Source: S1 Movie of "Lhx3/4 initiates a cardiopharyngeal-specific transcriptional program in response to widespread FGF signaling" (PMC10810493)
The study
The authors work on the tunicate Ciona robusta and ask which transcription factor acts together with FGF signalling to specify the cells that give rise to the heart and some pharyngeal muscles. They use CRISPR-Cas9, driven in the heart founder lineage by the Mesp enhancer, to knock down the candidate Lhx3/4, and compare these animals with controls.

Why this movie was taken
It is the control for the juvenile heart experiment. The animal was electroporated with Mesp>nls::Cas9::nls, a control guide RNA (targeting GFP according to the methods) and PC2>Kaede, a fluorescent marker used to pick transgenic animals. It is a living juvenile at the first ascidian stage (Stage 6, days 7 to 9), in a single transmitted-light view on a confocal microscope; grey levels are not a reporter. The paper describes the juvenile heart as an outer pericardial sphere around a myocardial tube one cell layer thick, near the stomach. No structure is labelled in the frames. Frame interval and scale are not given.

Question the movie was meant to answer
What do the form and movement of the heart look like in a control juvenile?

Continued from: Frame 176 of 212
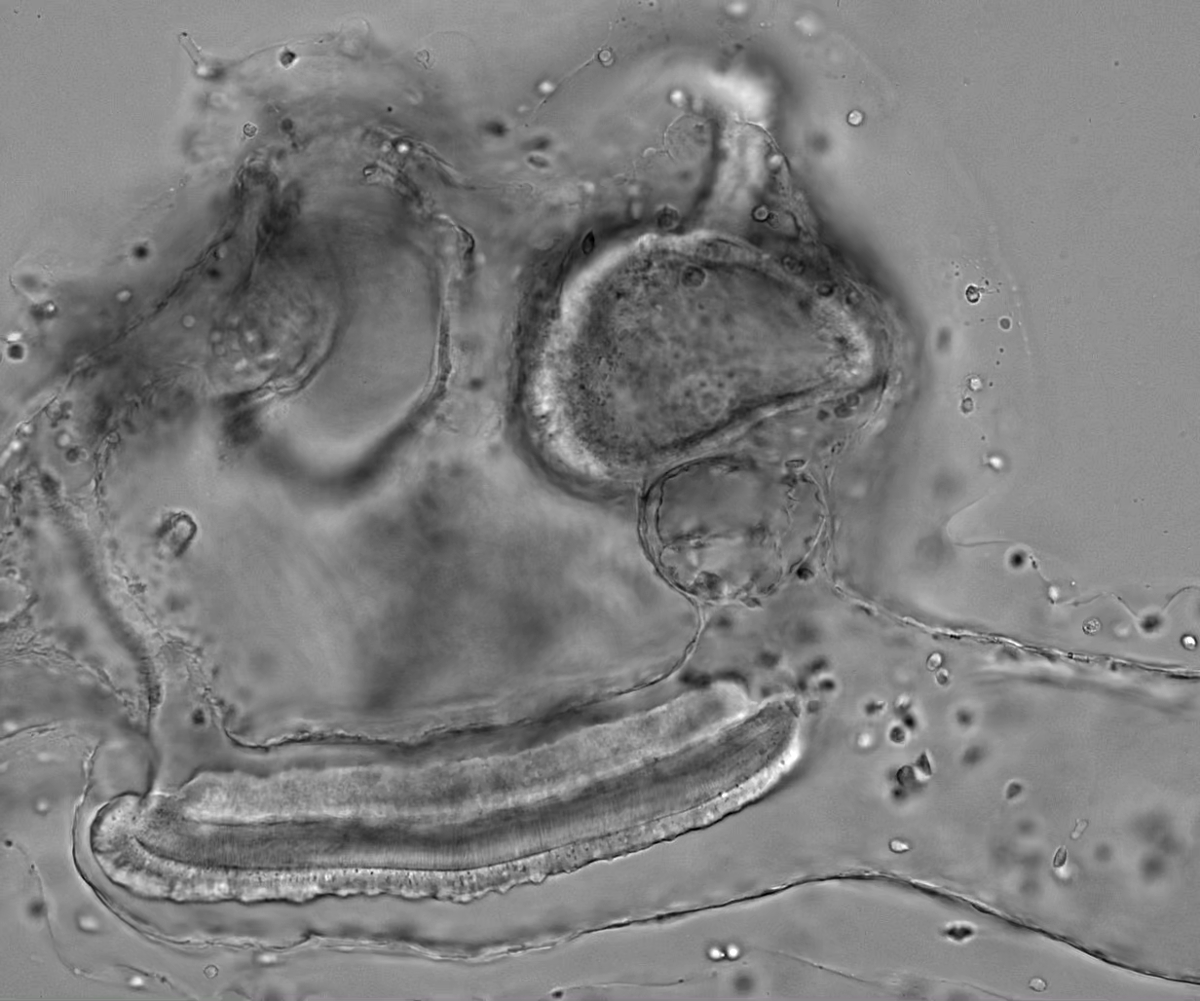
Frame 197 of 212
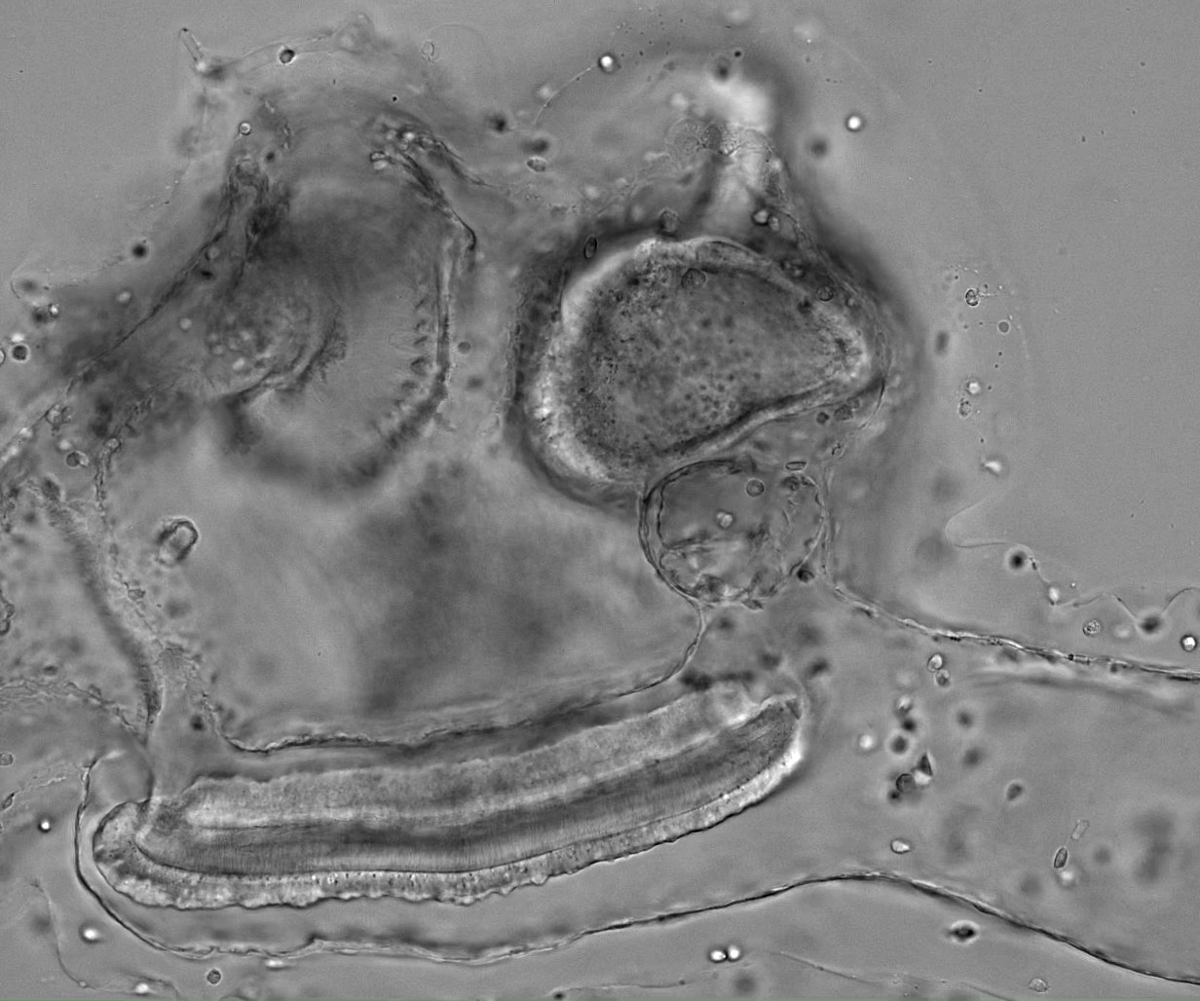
The heart beats twice in this interval, and the first beat runs the other way: the pump has reversed. At frames 178 and 179 the wall on the endostyle side bunches while the stomach-side part is still open and clear; by 181 the endostyle side has reopened and the stomach-side part has crumpled. A rounded cell appears in the endostyle-side part at 180 and shifts toward the stomach. Cells had just been moving into the gap between heart and endostyle, so this beat probably drew blood from there. About seven frames later, far sooner than after earlier beats, a second beat starts from the stomach side again, and a cell waiting at that end enters the tube. In other work, Ciona hearts have a pacemaker at each end [PMC5715705]; here the two seem to be taking turns. The tube then rests with two rounded cells in its stomach-side part.

The gill-slit cilia resume early, as the first beat begins: sparse hairs appear near one end of the slit, tufts follow a frame or two later, and by about 187 evenly spaced peaks line the edge. The slit's rim was already sharp while they were missing, so a temporary arrest now looks more likely than tilt alone, though a focus change may contribute.

The front of the endostyle settles only slightly outward, consistent with muscle close to full relaxation.

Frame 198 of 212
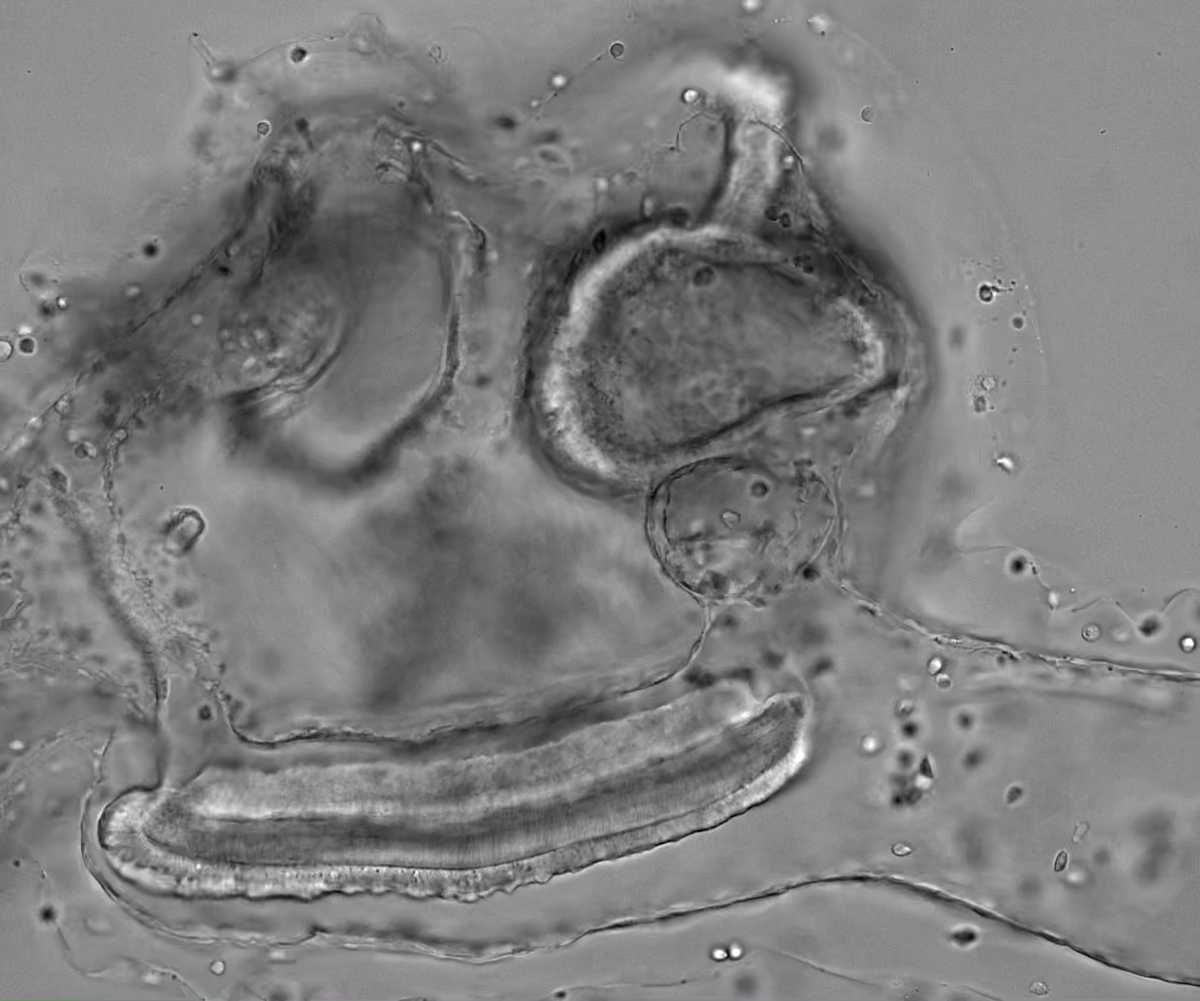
The juvenile contracts again, repeating the earlier episode. Stomach, heart, intestine, gill slit and surrounding tunic shift together toward the stalk within one frame, and the front of the endostyle pulls back and lifts slightly, while cells in the stalk stay in place. This again fits body-wall muscle, not identified here, shortening against the attached base. The intestine sharpens and the stomach contents blur, so the body also tilts.

The gill-slit peaks and the fine hairs across the opening vanish in the same frame, leaving a sharp, smooth rim. Cilia lost at the start of two contractions, and recovered between them, strengthen the case for a nerve-driven arrest coordinated with body muscle, although tilt accompanies both losses.

The heart rides along without a clear beat. Its slanting ridge persists, the pericardium widens slightly as it did before, probably from squeezing or tilt, and both rounded cells stay inside, changing mainly in focus.

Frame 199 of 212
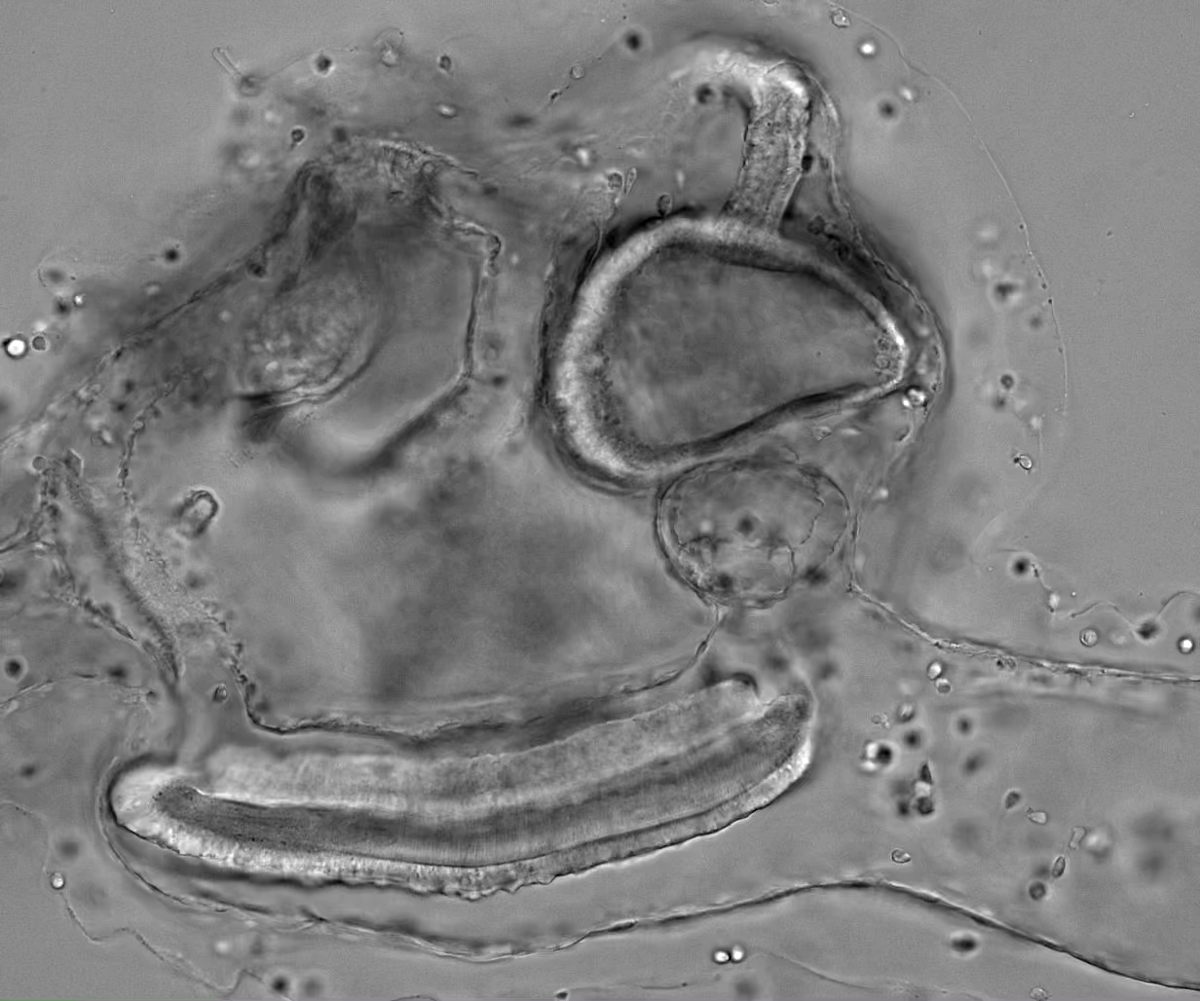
The second body contraction deepens and reaches the front of the pharynx, following the sequence of the first. Stomach, heart, gill slit and tunic move farther toward the stalk, while the front of the endostyle now pulls back and lifts strongly and its rear end moves much less. The stalk and its cells again swing sideways rather than shortening, so the attached base again acts as the anchor. The intestine and peripharyngeal band sharpen as the body tilts, as they did before.

The gill-slit rim becomes more angular and still lacks ciliary peaks. Shortening of the body wall probably bends it, although tilt could contribute; the cilia may still be arrested.

Inside a barely changed pericardium, the slanting ridge gives way to jagged folds, and the rounded cells shift or change focus. Similar jagged folds appeared at this stage of the first contraction, which favours passive deformation or a tilted section of the myocardium over a beat, though a coincident beat is not excluded.

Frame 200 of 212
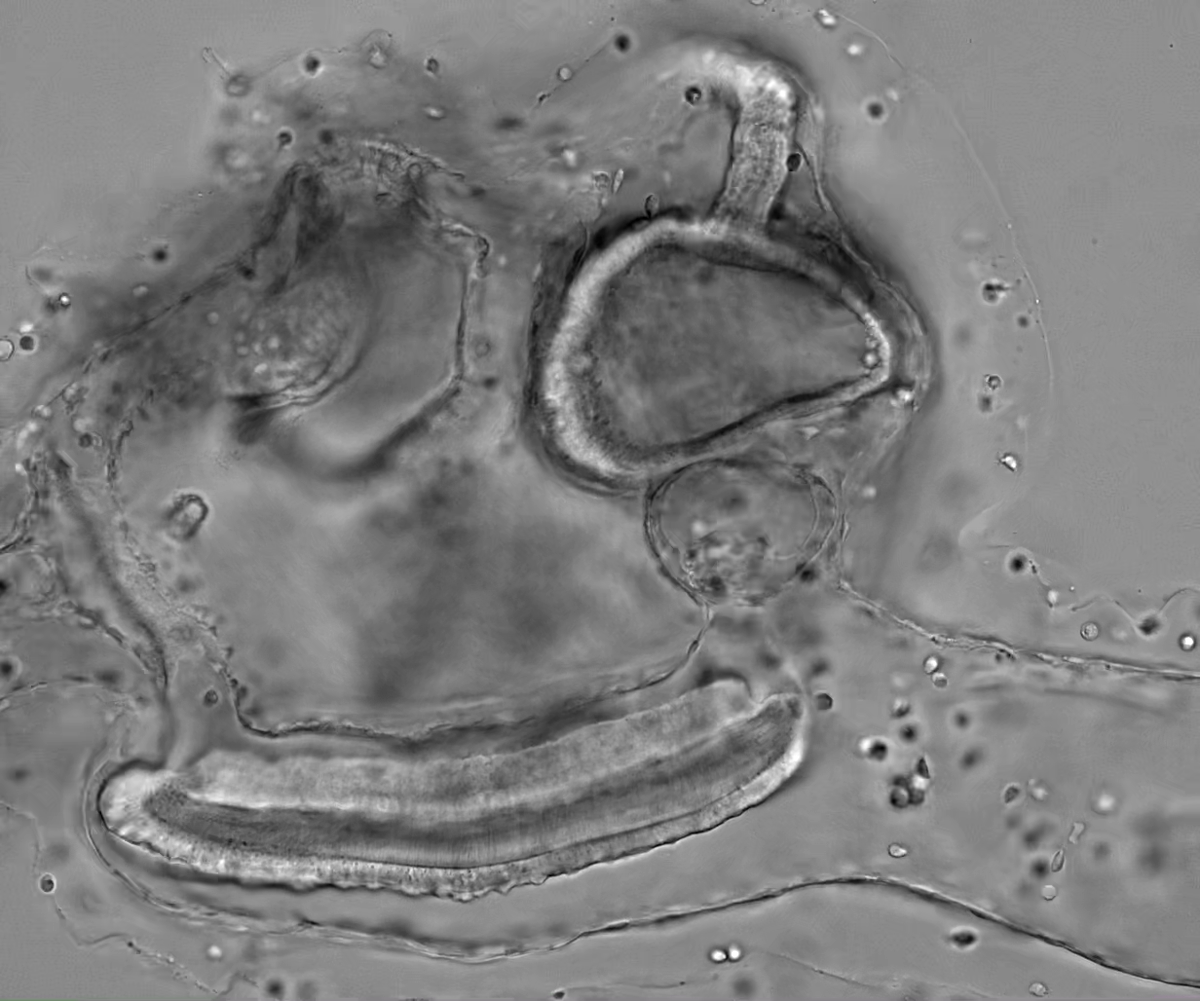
The juvenile begins to recover from its second contraction, and the heart probably beats as it does so. Stomach, intestine, gill slit and both ends of the endostyle move back together away from the stalk, which swings partway back from its sideways bend, as expected if body muscle lets go and the tunic recoils from the anchored base.

The heart does more than ride along. Its jagged folds bunch into a compact mass on the endostyle side, while the part of the tube next to the stomach stays open and wide. In the third beat such a mass was the second half of a wave that had already crumpled the stomach side; here the stomach side has not been squeezed first. So if this is a beat, it probably starts at the endostyle side, as in the first beat after the earlier body contraction. The stomach and intestine keep nearly the same focus, so tilt alone explains the change poorly, though passive refolding on unloading remains possible.

The rounded cells in the heart blur without clearly leaving. A dark cell sharpens beside the endostyle's rear end, where blood for a beat in this direction would come from. The gill-slit rim still lacks ciliary peaks, consistent with continued arrest.

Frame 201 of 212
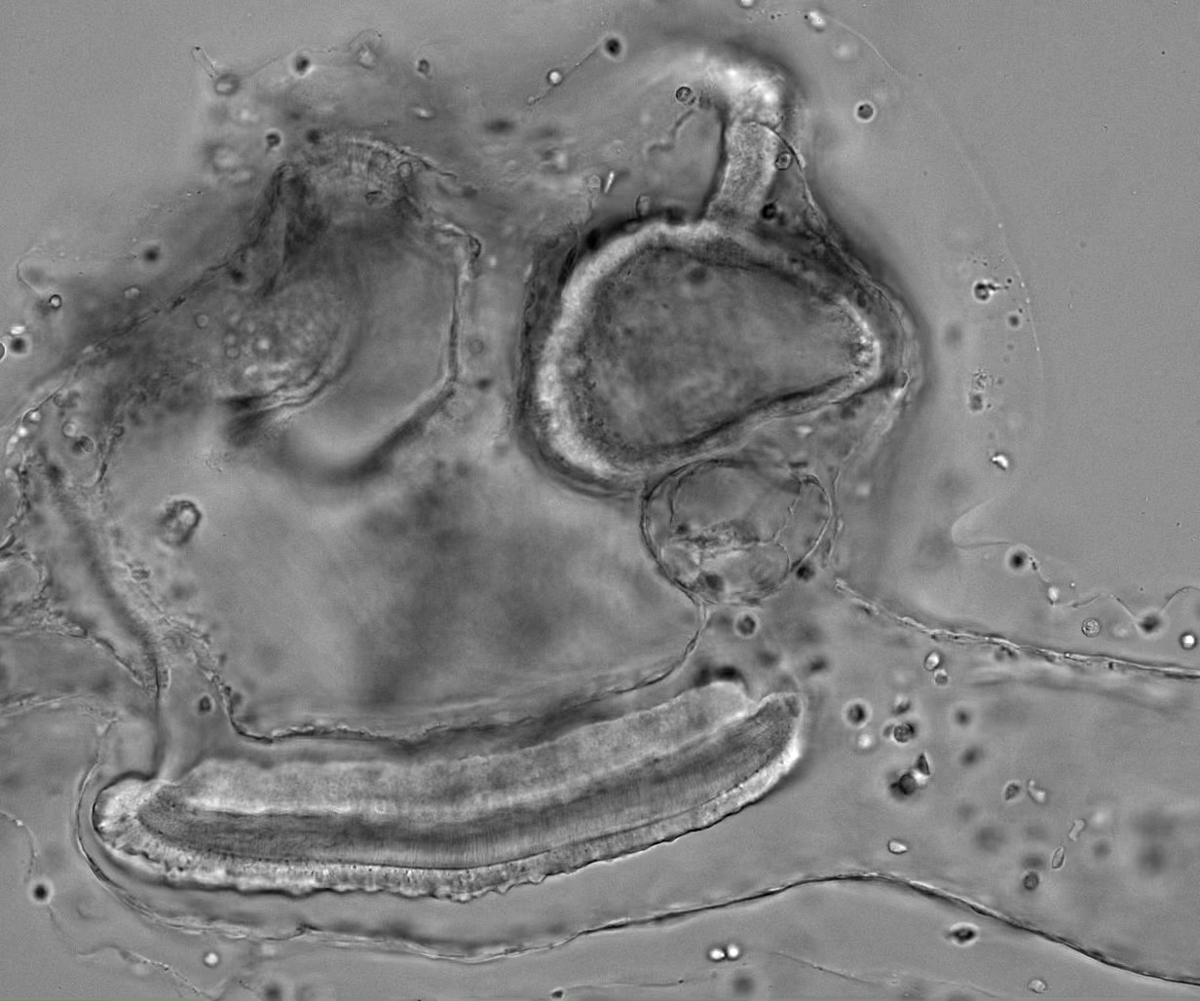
The contraction wave moves through the heart toward the stomach as the juvenile recovers further from its second contraction. The compact mass on the endostyle side opens into thin folds with rounded pockets below it, while the smooth wall of the stomach-side part starts to pull in from the pericardium, which keeps its outline. One part reopening as the next narrows is what a travelling wave should do, so this supports a beat in the last frame that started on the endostyle side. The body is still tilting, however: the intestine and the cells beside it change focus.

Stomach, gill slit and heart drift farther from the stalk, the front of the endostyle less and its rear end hardly at all, the same pivot seen in the first recovery.

Blood cells near the stalk base rearrange, some shifting toward the heart, and one appears between heart and endostyle, possibly the dark cell seen beside the endostyle a frame ago. Cells entered this gap during the first recovery too. Re-expansion of the body probably draws blood in, and the endostyle side of the tube, now refilling, could add suction. The gill-slit rim still lacks ciliary peaks.

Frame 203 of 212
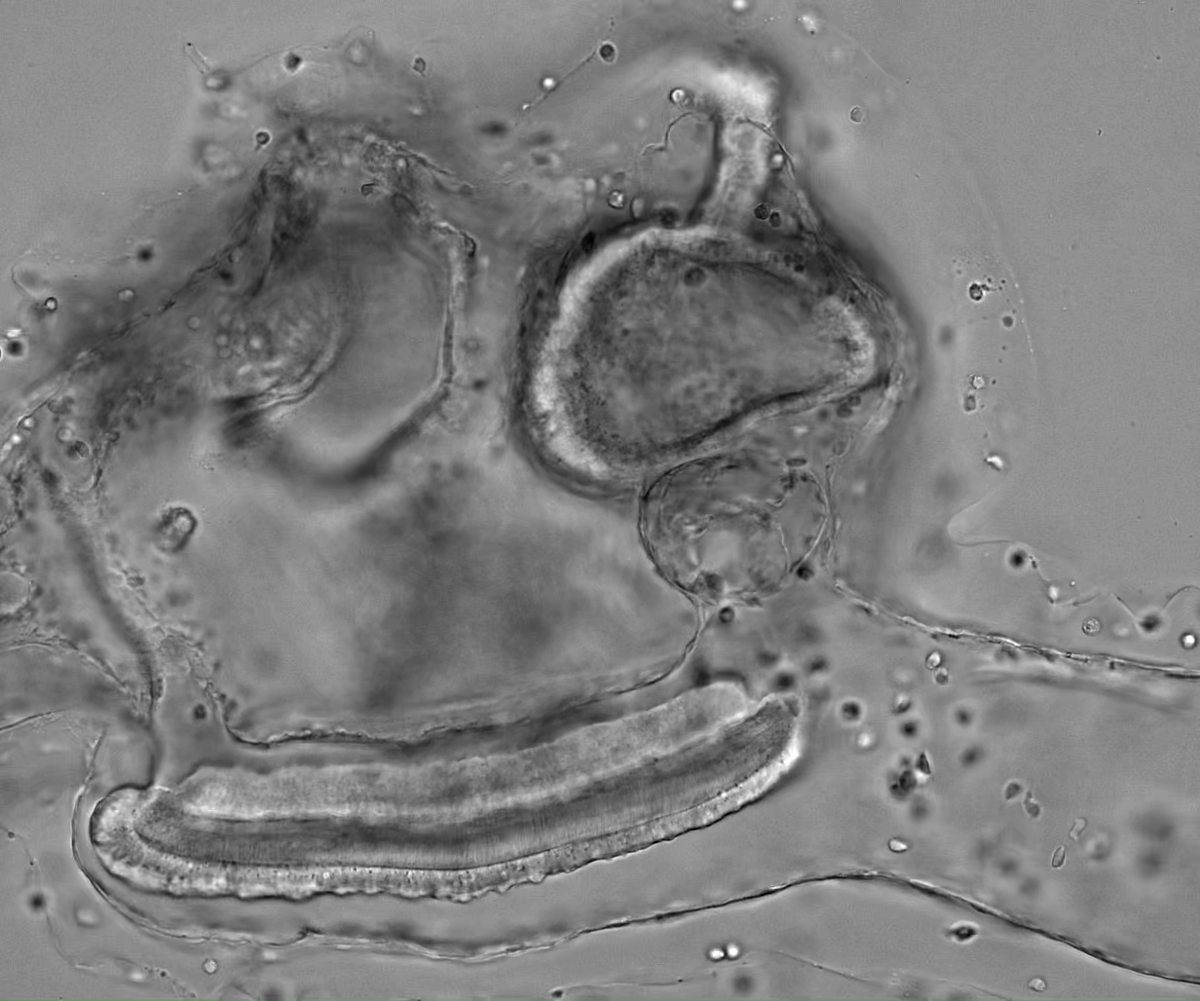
The heart completes its reversed beat while the juvenile eases out of its second contraction. Within one frame the stomach-side part of the tube crumples into ridges, and by the current frame its folds are drawn up against the stomach as an arch, leaving the endostyle-side part wide and clear inside an almost unchanged pericardium. The wave has therefore crossed the heart from endostyle side to stomach side over about three frames, opposite to the first four beats and the same way as the beat that followed the first body contraction. A changing optical section could alter the look of the folds, but it would not easily produce this order.

A blood cell lying between heart and endostyle moves close to the heart's endostyle-side end, mostly in the first step, then stops there. This fits blood being drawn toward the refilling end, now the inlet, though body recoil could push the same way.

The front of the endostyle settles outward and down and the stomach creeps on, while the stalk cells barely shift, as expected of slowing recoil. The gill-slit rim still lacks ciliary peaks.

